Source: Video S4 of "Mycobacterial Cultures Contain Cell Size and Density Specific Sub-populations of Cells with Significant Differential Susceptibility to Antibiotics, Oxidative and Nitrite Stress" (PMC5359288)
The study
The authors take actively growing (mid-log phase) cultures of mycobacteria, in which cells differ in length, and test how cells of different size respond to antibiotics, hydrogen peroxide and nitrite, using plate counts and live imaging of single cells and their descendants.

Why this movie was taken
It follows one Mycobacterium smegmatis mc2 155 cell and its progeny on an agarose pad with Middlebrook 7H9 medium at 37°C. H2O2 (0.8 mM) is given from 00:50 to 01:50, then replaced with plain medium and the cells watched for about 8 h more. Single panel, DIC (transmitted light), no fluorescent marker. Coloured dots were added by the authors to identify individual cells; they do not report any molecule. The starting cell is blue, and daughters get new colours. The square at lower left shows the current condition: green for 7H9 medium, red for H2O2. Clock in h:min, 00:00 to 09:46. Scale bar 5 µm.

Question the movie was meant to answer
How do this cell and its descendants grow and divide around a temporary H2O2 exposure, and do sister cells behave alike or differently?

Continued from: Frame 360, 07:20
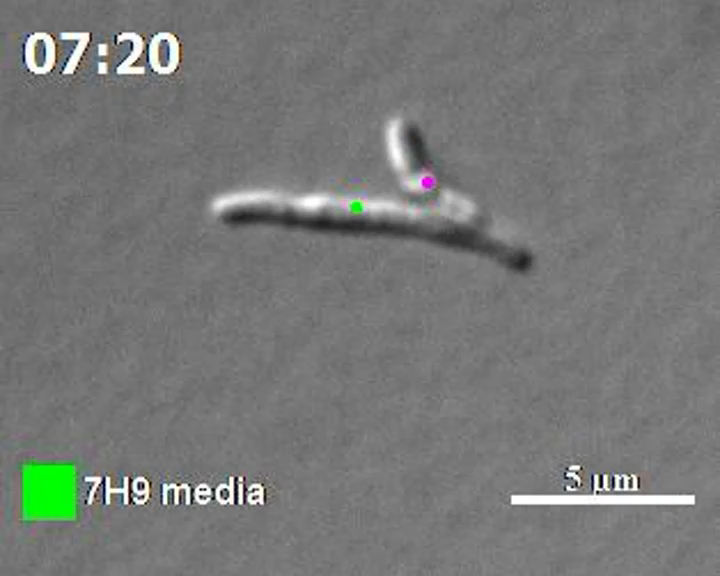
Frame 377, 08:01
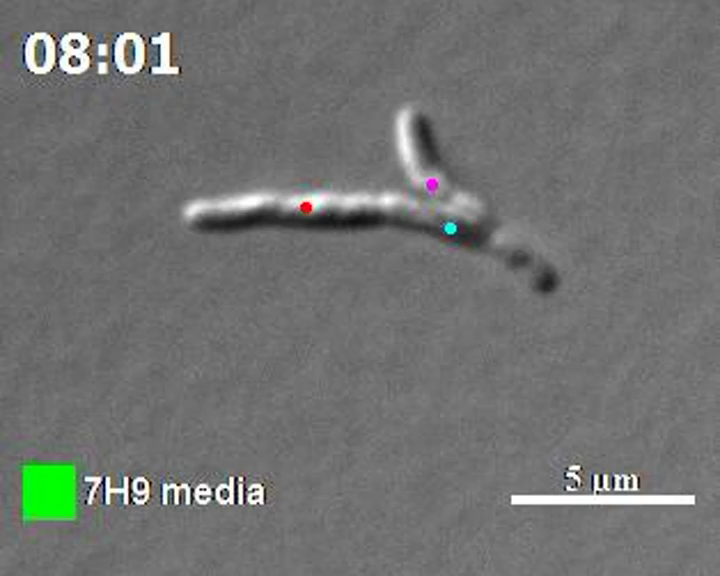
The longer sister has probably divided between 07:31 and 08:01, showing that it can complete another cycle after peroxide. A bend of roughly 20° now sharpens near midcell, where it was gently curved, and the authors mark two daughters, about 5.5 to 6 and 4.5 to 5 µm long. The small angle suggests limited hinge opening; the septum and the snap itself are not visible. The bend lies well toward the young pole from the bright patch, so my suggestion of the notch beside that patch as division site looks wrong.

About 6.5 h separate this division from the founder's, over twice a normal cycle, matching the long pause. Combined length reaches about 10.5 µm, a near-normal gain. The outermost end looks narrow and beaded, perhaps from uneven new wall or defocus.

The shorter sister's free tip moves about 0.3 µm, hinting at renewed growth, though displacement by its dividing sibling could contribute. It remains undivided, so the sisters now differ in progress through the cycle.

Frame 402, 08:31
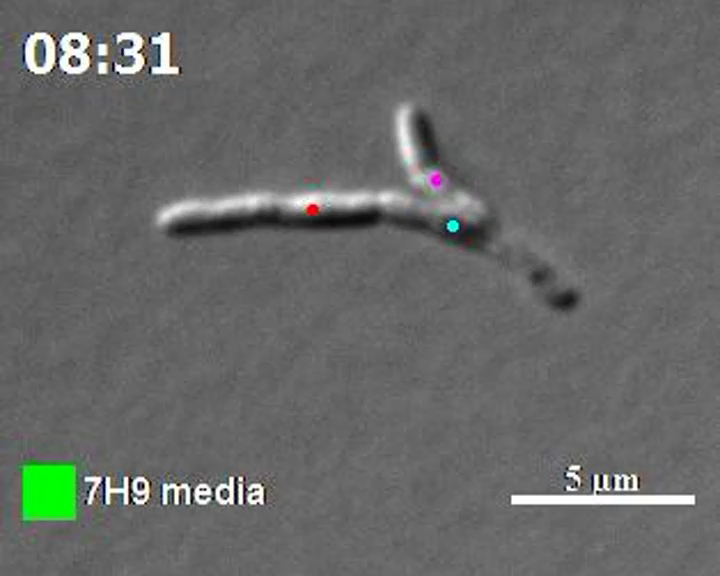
The longer sister's two marked daughters are growing at about the full normal rate, so their lineage no longer shows a growth deficit 6.5 h after peroxide removal. Their combined length rises by about 1.5 µm to 12 µm, against roughly 1.3 µm for a 3 h doubling, and the steady gain is shared almost equally between the two outer ends. The bend between them stays in place and does not sharpen. Most new wall is therefore probably going in at the established poles, while the young poles at the division site lag, as expected after division in other work. The septum is still not visible, so division rests mainly on the authors' marking.

The outermost cell's beaded pattern travels with its tip. Defocus probably contributes, although growth just behind a tip could also carry wall features forward.

The original shorter sister extends less than 0.1 µm, against 0.3 to 0.4 µm expected. That weakens my hint of its renewed growth; its earlier movement was probably displacement, but its intact outline leaves its viability open.

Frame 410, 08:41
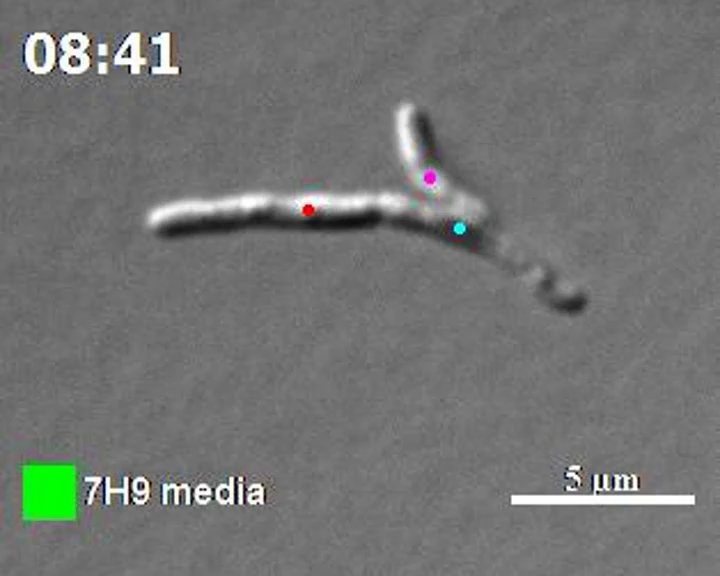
The longer sister's two daughters keep elongating at the full normal rate. Their outer poles move apart by about 0.2 and 0.3 µm, together about 0.5 µm in ten minutes, which is what a 3 h doubling predicts for 12 µm of combined cell. The bend between them holds its place and angle, so most new wall is still probably going in at the established outer poles.

The outermost cell's end now looks like a continuous, narrow, wavy rod with a curled tip, where separate dark beads were seen before. The beads were therefore probably not fixed wall features carried forward by growth, as I suggested. A tilted or defocused tip fits better, and the growing pole may be bending against the pad, but DIC cannot tell these apart.

The original shorter sister's free tip barely moves. Its bent hinge end looks clearer, without measurable extension, so its lag persists; only about 0.1 to 0.2 µm was expected.

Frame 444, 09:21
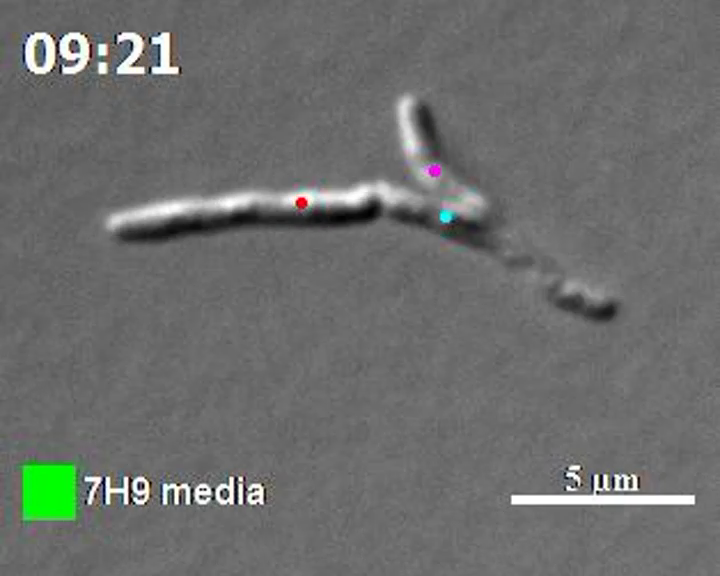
The longer sister's two daughters keep growing at the full normal rate, 7.5 h after peroxide removal. Their outer tips advance by about 1.1 and 0.9 µm, a total of 2 µm in 40 minutes, just what a 3 h doubling predicts for 12.5 µm of combined cell. Each is now about 7 to 7.5 µm, beyond the founder's length at division, with no convincing new constriction.

The junction between them, smooth at 08:41, gradually sharpens into a kink with a notch on one side. This strengthens the case that they are separate cells, which had rested mainly on the authors' marking. Growth at the young poles may be starting to fold the joint, or pressure against the pad may be buckling it.

The original shorter sister's free tip shifts about 0.2 µm, but its hinge end and the neighbouring junction shift similarly, so it is probably being pushed rather than growing. About 0.5 µm was expected. It stays intact, but lags strongly behind its sister's lineage.

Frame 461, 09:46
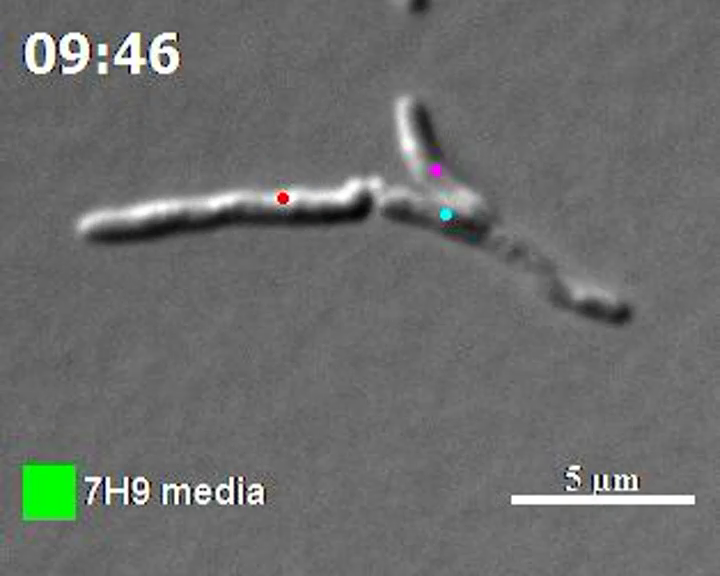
The longer sister's two daughters are still growing as the movie ends, reaching about 8 and 7.5 µm with no convincing new constriction. Their outer tips advance about 0.8 and 0.4 µm, slightly below the 1.5 µm total a 3 h doubling predicts. In the daughter farther from the hinge with the shorter sister, the side wall shifts outward along with its tip, so part of that advance is displacement. Growth at its young pole, perhaps now matured, could be pushing it away. The notch between the daughters deepens into a gap, firmly supporting completed division.

The shorter sister's free tip stays put and it has not divided. Over the whole movie, however, it has gone from about 2.5 to nearly 4 µm, with about 0.6 µm of that since 06:00, when its two ends became easier to follow. It is therefore probably alive and adding envelope slowly, not fully arrested, though overlap limits this estimate and residual damage may be holding it back.

The sisters thus survived the dose intact but diverged: the larger returned to near-normal growth and divided, while the smaller grew slowly and did not. One pair cannot separate the effects of size, pole age or unequal damage.

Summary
An *M. smegmatis* rod grows by adding envelope mainly near its poles, then splits at a septum, often unequally. In other work, H2O2 damages DNA and iron-sulphur proteins while KatG and other peroxidases remove it; none of this is visible here.

The founder lengthened slowly, about 0.5 µm/h, and kept that pace for the first 30 minutes of the dose, from 6.3 to 6.5 µm. It then divided under H2O2 by V-snapping (between 01:20 and 01:30), into sisters of about 4.3 and 2.5 µm. Both stayed intact, but together gained only about 0.1 µm by 02:40 and 0.2 µm more by 03:50, probably held back by damage and repair. The longer sister then sped up to a near-normal rate by 05:40, extending at both ends. It grew far longer than the founder before dividing between 07:31 and 08:01. Its daughters grew at about the normal rate, reaching roughly 8 and 7.5 µm by 09:46 without clear division.

The shorter sister never divided. It went from about 2.6 µm (02:10) to 3 (05:10), 3.4 to 3.7 (07:20) and nearly 4 µm (09:46), so it probably grew slowly throughout the recovery.

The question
The movie answers this partly. Growth was slow before the dose and unchanged in its first half hour (00:00–01:20), nearly absent from division until 02:40, and then recovered, with division completed during exposure (01:30) and again by 08:01. The first sisters behaved alike at first (02:10) but then differently: by 07:20 the longer had doubled its length while the shorter had gained a third to a half, and only the longer divided (08:01, 09:46). The longer sister's two daughters grew similarly from 08:01 to the end.

The pause is well below the founder's own pace, and in another movie of the study an undivided cell under the same exposure also stopped lengthening from 01:00 to 02:40, so peroxide is its likely cause. One lineage and no untreated control on this pad still limit that, and one pair cannot tie the divergence to size, although in other work by this group short sisters are the more stress-sensitive (PMC8151439). Overlap at the hinge blurs the shorter sister's length.

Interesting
First, the longer sister divided at about 10 µm, against 6.5 µm for the founder, and both its daughters passed 7 µm undivided. Persisting DNA damage may restrain septation after growth has recovered; moderately likely, though length varies naturally. A RecA-dependent reporter with labelled FtsZ, in treated and untreated lineages, would test this.

Second, between 02:10 and 07:20 the longer sister's young pole advanced about 3 µm, its free tip only about 1.3 µm. Much of the excess came before 06:20; from then to 07:20 a wall mark between the poles stayed in place and both ends gained about 0.7 µm. In other work a new pole takes off after a lag of about 3 h (PMC6978421), so a late surge there is partly expected, but its outpacing the old pole is not. Confidence is low, because the cell could slide earlier. Pulse-chase labelling of the wall with fluorescent D-amino acids would separate growth from movement.

Third, at 09:46 the outer daughter has a thin, faint stretch between two thicker parts. It could be a weak or constricted wall, local loss of contents, or simply a segment tilted out of focus, which I think at least as likely. Z-stacks with a membrane dye and propidium iodide would distinguish these.

